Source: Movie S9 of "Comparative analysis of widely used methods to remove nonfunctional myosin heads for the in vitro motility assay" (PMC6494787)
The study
The authors use purified rabbit fast skeletal muscle proteins, with no cells. Heavy meromyosin (HMM, a myosin motor fragment) is adsorbed to a coated glass surface and actin filaments are filmed on it in the presence of MgATP. They compare two ways of dealing with nonfunctional "dead" motor heads: spinning them out with actin before the assay, or covering them with unlabelled "blocking actin".

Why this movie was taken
Blocking actin is normally non-fluorescent and cannot be seen. Here Alexa-488-labelled actin filaments, added at the same 1 µM concentration, take its place on HMM adsorbed to trimethylchlorosilane (TMCS)-treated glass, in an otherwise standard assay. Single greyscale fluorescence channel; bright signal is labelled actin. One panel, 40 frames, no printed clock or scale bar; stated frame rate 4.98 per second, field of view 84 x 84 µm, 28.0 °C.

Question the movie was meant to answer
How are actin filaments added at the blocking-actin concentration distributed on the motor surface, and how, if at all, do they move?

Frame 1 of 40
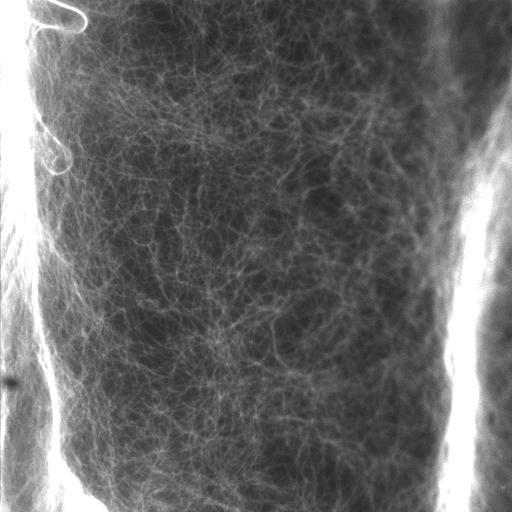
This is a stripped-down muscle motor: rabbit HMM, myosin's two heads on a short tail, stuck to TMCS-treated glass, with labelled actin filaments lying on it. Each active head binds actin, swings, then lets go when it takes up fresh MgATP, so many heads together propel a filament along its length. Dead heads hold on despite ATP and act as tethers. Blocking actin is meant to occupy them, on the assumption that it stays put; the labelled stand-in lets us test that.

At this moment the actin is far from an even coat. Across the middle, fine filaments cross in every direction in a dense mesh with small sparse gaps, much as expected if they landed at random on a crowded surface. At both sides, actin is concentrated into massive bundles, micrometres thick and running roughly parallel, though saturation hides their inner structure and exaggerates their width. Thinner strands splay from the left bundle, and two bend back in smooth loops about 5 µm across. Such hairpins could form if motors push a strand whose front is held or steered aside, but slack bundles could also settle that way. Active sliding probably helped gather these bundles; a single frame cannot show whether anything is moving.

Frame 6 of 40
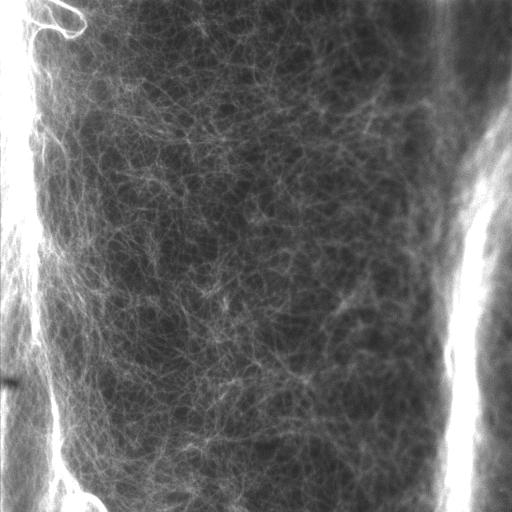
The motors are driving this actin: in about one second the mesh has largely rewoven itself, its fine pattern keeping a correlation of only about 0.4 with the start, so the stand-in for blocking actin is not a fixed cover over dead heads. Curved filaments dissolve into new crossings and gaps of several micrometres fill in, steadily from frame to frame. Rabbit fast HMM in MgATP typically slides actin several micrometres per second near this temperature, which fits. Drift is unlikely, because the right-hand bundle barely shifts, and flow would carry everything one way. Single filaments are too crowded to track, so some may be tethered.

The loops show the sliding most directly. On the left, the outer limb of the upper hairpin first runs on around the bend and closes a gap to the limb returning to the bundle; by the end of the second that returning limb has turned and started down the bundle's edge, while a thin strand branches off inside the loop. So this hairpin is a path that actin moves along, not just slack. The lower hairpin's end runs back up toward the bundle and its bend fades, leaving two faint limbs. Further down a strand thins, and the mass at the bottom opens into an arch. The thick right-hand bundle holds its course, probably because most of its filaments lie beyond the heads' reach or are pulled in opposing directions; saturation could hide sliding inside it.

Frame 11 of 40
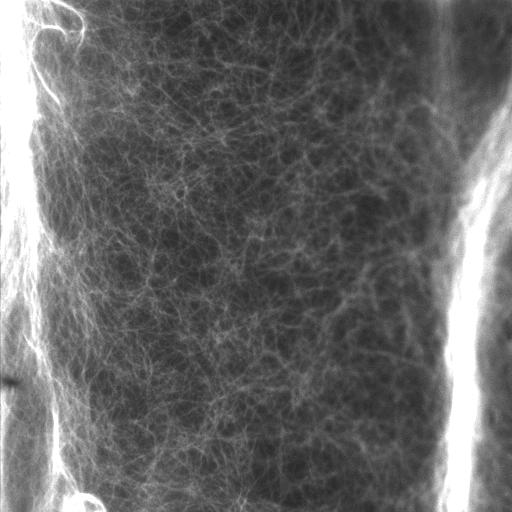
The motors are now taking the left bundle apart. The strand that runs down the bundle's edge is the upper loop's returning limb: it turns at the bundle without a break, and its tip advances steadily at 5-6 µm/s. That is within the range of HMM-driven sliding, though lone filaments are usually as fast or faster: 6-9.5 µm/s at 28 °C in this study's assays with blocking actin, and 7-10 µm/s at 24-26 °C on the same kind of surface (PMC11445438). One-way extension is hard to explain by Brownian writhing. Around 2 s the outer limb stops curling into the returning limb and runs on downward, probably because its leading filaments have been steered onto a new path. That opens the loop and cuts off the strand it had been feeding.

Midway down, the solid bundle loosens into separate strands, and the link below its small knot thins into fine filaments. The mesh does not dim and the right-hand bundle stays bright, so bleaching or focus alone is unlikely to explain this. The knot itself barely moves, perhaps held by dead heads or entanglement. My first note suggested that sliding gathered these bundles; here it mostly disperses them, so they may have formed before or during loading.

The mesh keeps reweaving without clearing, so its actin is redistributed but stays on the surface.

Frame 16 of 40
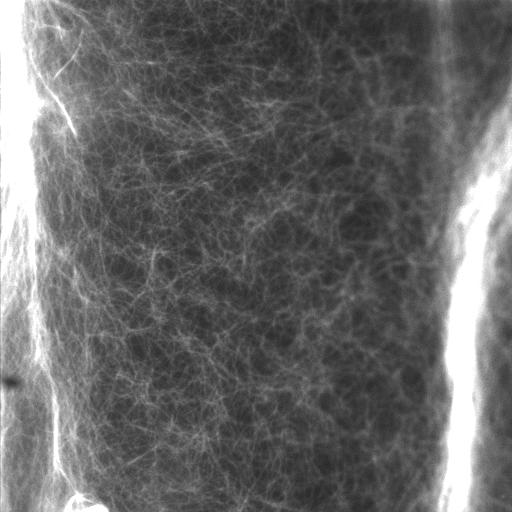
The motors are sliding whole strands along their own paths. The strand running down the left bundle's edge has pushed its tip another 5-6 µm in one second, at a nearly constant pace. Beside it, the outer limb of the upper loop leads at a similar speed while the arc behind it empties, leaving a short, separate piece. Front and rear advancing together is what HMM-driven sliding predicts; actin growing at its tip would leave its rear in place. My last note had this limb running straight on downward, but its front now bends back toward the bundle. Where the lead strand passes, the bundle's edge begins to swell outward as a blunt bulge, so more actin is probably being pushed out of the bundle there.

Midway down, the side spur has gone and the loosened strands have partly drawn together, while the bottom arch closes, so sliding gathers as well as disperses. The right-hand bundle holds.

The mesh reweaves, yet one small Y-shaped junction in it persists. Dead heads could be pinning actin there, or successive filaments may be following the same track.

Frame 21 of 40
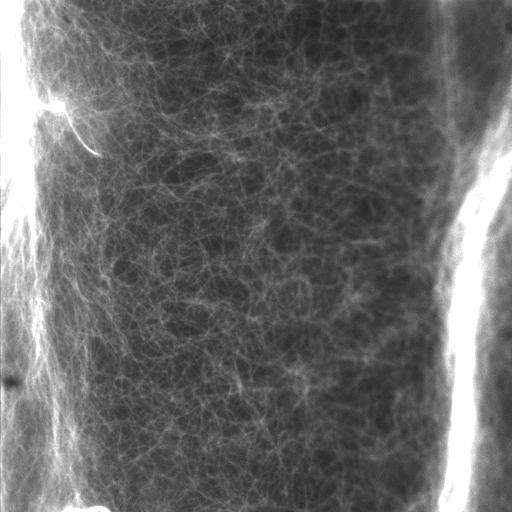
The motors carry the lead strand another 5 µm or so in one second, now curving away from the left bundle into the mesh, and its track along the bundle's edge empties behind it. The outer limb follows: its rear leaves the old loop, and its front meets the leader's track and merges into it. At that crossing the bulge on the bundle grows outward by 3-4 µm into a thick, bright tongue that reaches under the lead strand. The tongue stays joined to the bundle as it lengthens, so it is mainly actin pushed out of the bundle; the outer limb can have added only a little.

Lower down, the straight strand frays and its link to the flattening arch breaks. The right-hand bundle no longer simply holds: its dense core extends continuously around the upper bend, so actin probably slides within it or enters from outside the view.

New gaps open in the mesh, some rimmed by curved filaments, while a star-shaped focus that formed early in this second stays put. Such points may be held by dead heads, but entanglement or continual replacement of filaments would look similar.

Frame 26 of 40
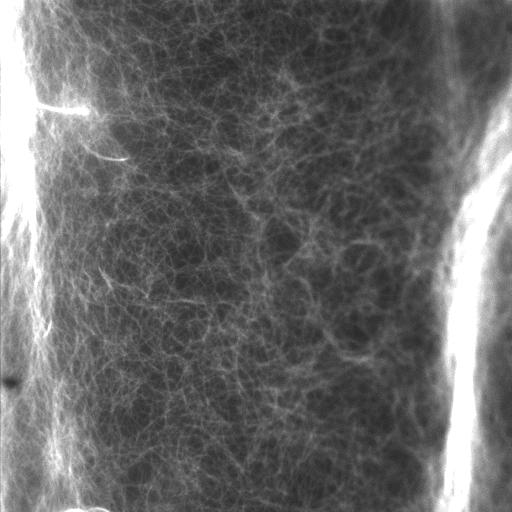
The motors have carried the lead strand free. Its front moves another 4–5 µm into the mesh in one second, while its rear leaves the left bundle and retraces the same curve, leaving a detached piece. The tongue behind it advances steadily about 4 µm in the same time and draws out into a thick strand running straight off the bundle. It is somewhat slower than the leader, and slower than lone filaments usually slide on HMM; many of its filaments may share few heads, or tethered ones may drag on the rest. Either way, the bundle feeds actin into the mesh.

The star-shaped foci in the mesh also dissolve, which favours passing crossings over lasting anchors of dead heads. Toward the right-hand bundle, the filaments gather into coarser curved bands around open gaps, probably by colliding and aligning as they slide. That bundle keeps its course, while the frayed left strands keep shifting.

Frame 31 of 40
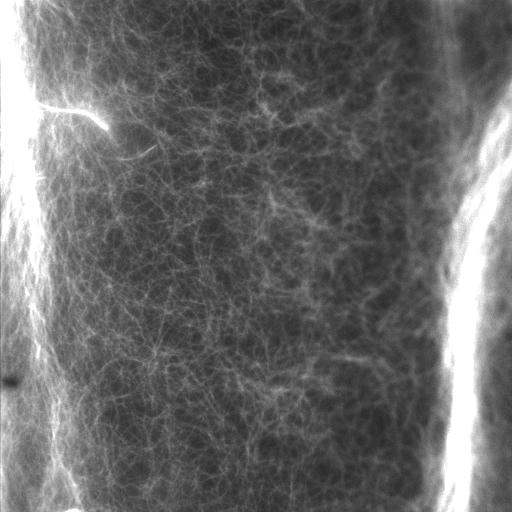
The motors now slide the lead strand as an independent piece: front and rear each advance about 5–6 µm in one second along one curve that turns back up into the mesh. It keeps much the same length while dimming, perhaps because filaments peel away or lift. The thick strand's front follows at about 4 µm/s and bends toward the leader's path, while its stretch near the left bundle thins, so the bundle is probably supplying less actin to it. Heads or neighbouring filaments could be steering that bend.

Lower down, the frayed left strands draw into a single strand that forks above the sinking arch, so the broken link is restored, at least in outline.

The coarse rings toward the right-hand bundle break up, so that alignment was transient, and a new star-shaped focus appears. One short band there stays in place, however, so local tethering or a reused track remains possible. The right-hand bundle keeps its course.

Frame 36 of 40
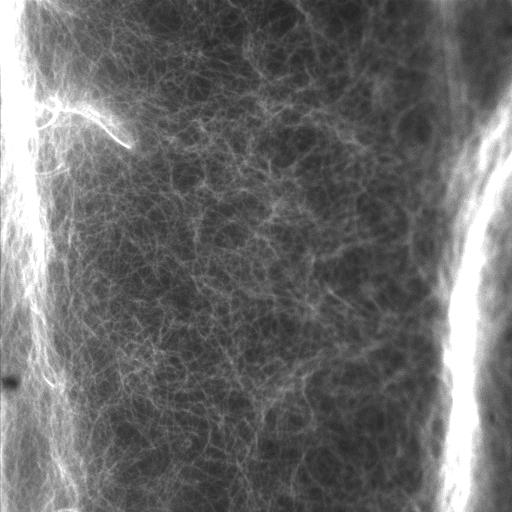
The motors have now spent the lead strand: its front slows where it meets filaments in the mesh, a thin tip slips about 2 µm past that crossing, its rear runs up behind, and within a second it shortens and fades into the mesh. Its filaments probably fan out onto separate paths at the tip, although lifting off would look similar.

The thick strand behind advances another 5 µm, and fine filaments splay along its outer flank, probably peeling away as individual heads steer them. A new strand bows out of the bundle just below its base, and the front of this strand slides up to the base, crosses it and starts to curl beyond. The base brightens as it arrives, perhaps because some filaments join the thick strand, though overlap alone would do the same. Just below, a pair of fine strands slides out of the bundle by about 4 µm, and farther down another strand advances at a similar pace and ends in a hook, while the fork beneath it disperses.

The short band near the right-hand bundle lengthens into an arc, then breaks up, and the star-shaped focus fades, which weakens the case for lasting tethers there. The right-hand bundle keeps its course.

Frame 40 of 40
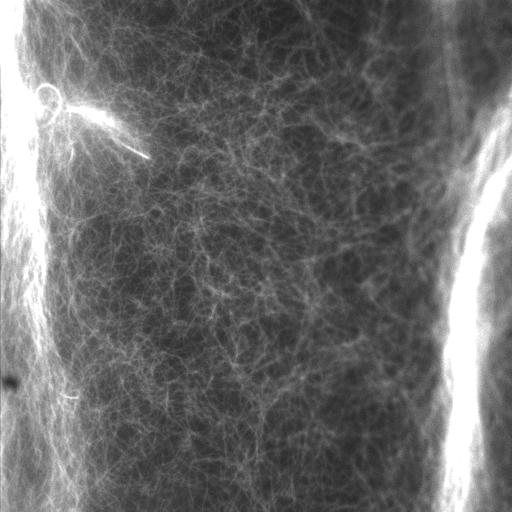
The motors keep sliding actin off the left bundle to the last frame. The thick strand's front advances another 3-4 µm in 0.8 s, still about 4 µm/s, but it narrows while the trunk behind it broadens into a brush of fine filaments. The strand is probably splitting as heads steer filaments apart, the likely fate of the earlier leader. At its base the new strand, having crossed over, curls right round until its front meets the bundle again, making a ring about 4 µm across; its leading filaments were probably steered in one direction and the rest followed. Inside the ring the thick strand's own link to the bundle thins, so the bundle is probably feeding it less.

Lower down, the hooked tip moves on about 4 µm as a short detached piece, while the fine pair below the ring curls up and largely disperses. The right-hand bundle keeps its course.

Two star-shaped foci in the mesh stay put while the filaments around them rearrange, so some pinning by dead heads remains possible. Overall, actin at the blocking concentration is unevenly spread and mostly mobile, not a static cover, though the movie cannot show how many dead heads it occupies.

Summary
Surface-bound HMM heads hydrolyse MgATP and push actin lengthwise; the ensemble moves a filament, while heads that fail to release it can resist. At 0 s, labelled actin forms a dense mesh between massive bundles. By 1 s the mesh has largely rewoven, and it keeps doing so to the end (7.8 s) without clearing or dimming. From about 1 s, actin that has run around a hairpin at the left bundle turns down the bundle's edge as a strand moving at 5–6 µm/s. Around 2 s its supply is steered elsewhere, and by 5 s its rear is free too; front and rear then follow one curve, as sliding predicts and tip growth does not. It fades into the mesh by 7 s, its filaments probably fanning out. From about 3 s a thicker tongue grows out of the bundle beneath it, advances at 4–5 µm/s and splays into a brush by 7.8 s, while another strand crosses its base and curls into a ring. The lower left bundle loosens, partly regathers and sheds strands. The right bundle keeps its course, although its bright core extends around the upper bend by 4 s.

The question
Actin at the blocking concentration is distributed very unevenly: a crowded mesh with small gaps, flanked by thick bundles (frame 1). Much of it moves. The mesh keeps only about 0.4 correlation with its starting pattern after a second and almost none after four (frames 1–21), and strands slide off the left bundle at about 4–6 µm/s (frames 6–40). It is therefore not a static, even cover. The movie answers distribution and the presence of motion clearly, but the mobile fraction only partly: single filaments are too crowded to track, saturation hides motion inside bundles, and a few foci and bands stay put for about 1–2.5 s, longer than the mesh around them. It does not show how many dead heads are occupied, or whether unlabelled blocking actin behaves identically.

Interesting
First, thick strands travel as units, then splay (frames 14–40). Their 4–6 µm/s is at or below the 6–9.5 µm/s of lone filaments in this study's assays with blocking actin at 28 °C, and below the 7–10 µm/s reported on similar surfaces (PMC11445438). Their filaments may share polarity, with few heads propelling many; tethering or drag could explain the lower speed. I am confident of the motion, not the cause. Sparse two-colour filaments with marked ends, with HMM density varied, would test it.

Second, strands follow hairpins and curl, and a ring about 4 µm across forms at the left bundle as a strand's front curls back to it (frames 32–40). The front moves throughout, so steering is likelier than a pinned tip. Confidence is low for one ring; adding known amounts of dead heads should change ring frequency if pinning matters.

Third, the left bundle sheds actin while the right bundle persists: the saturated area on the left falls by about a third, mostly in its lower part, but by only about 5% on the right. Filaments in the right one may lie beyond the heads' reach or be of mixed polarity. The difference is clear, the cause a guess; confocal imaging with sparse labelling at shorter exposure would separate these.

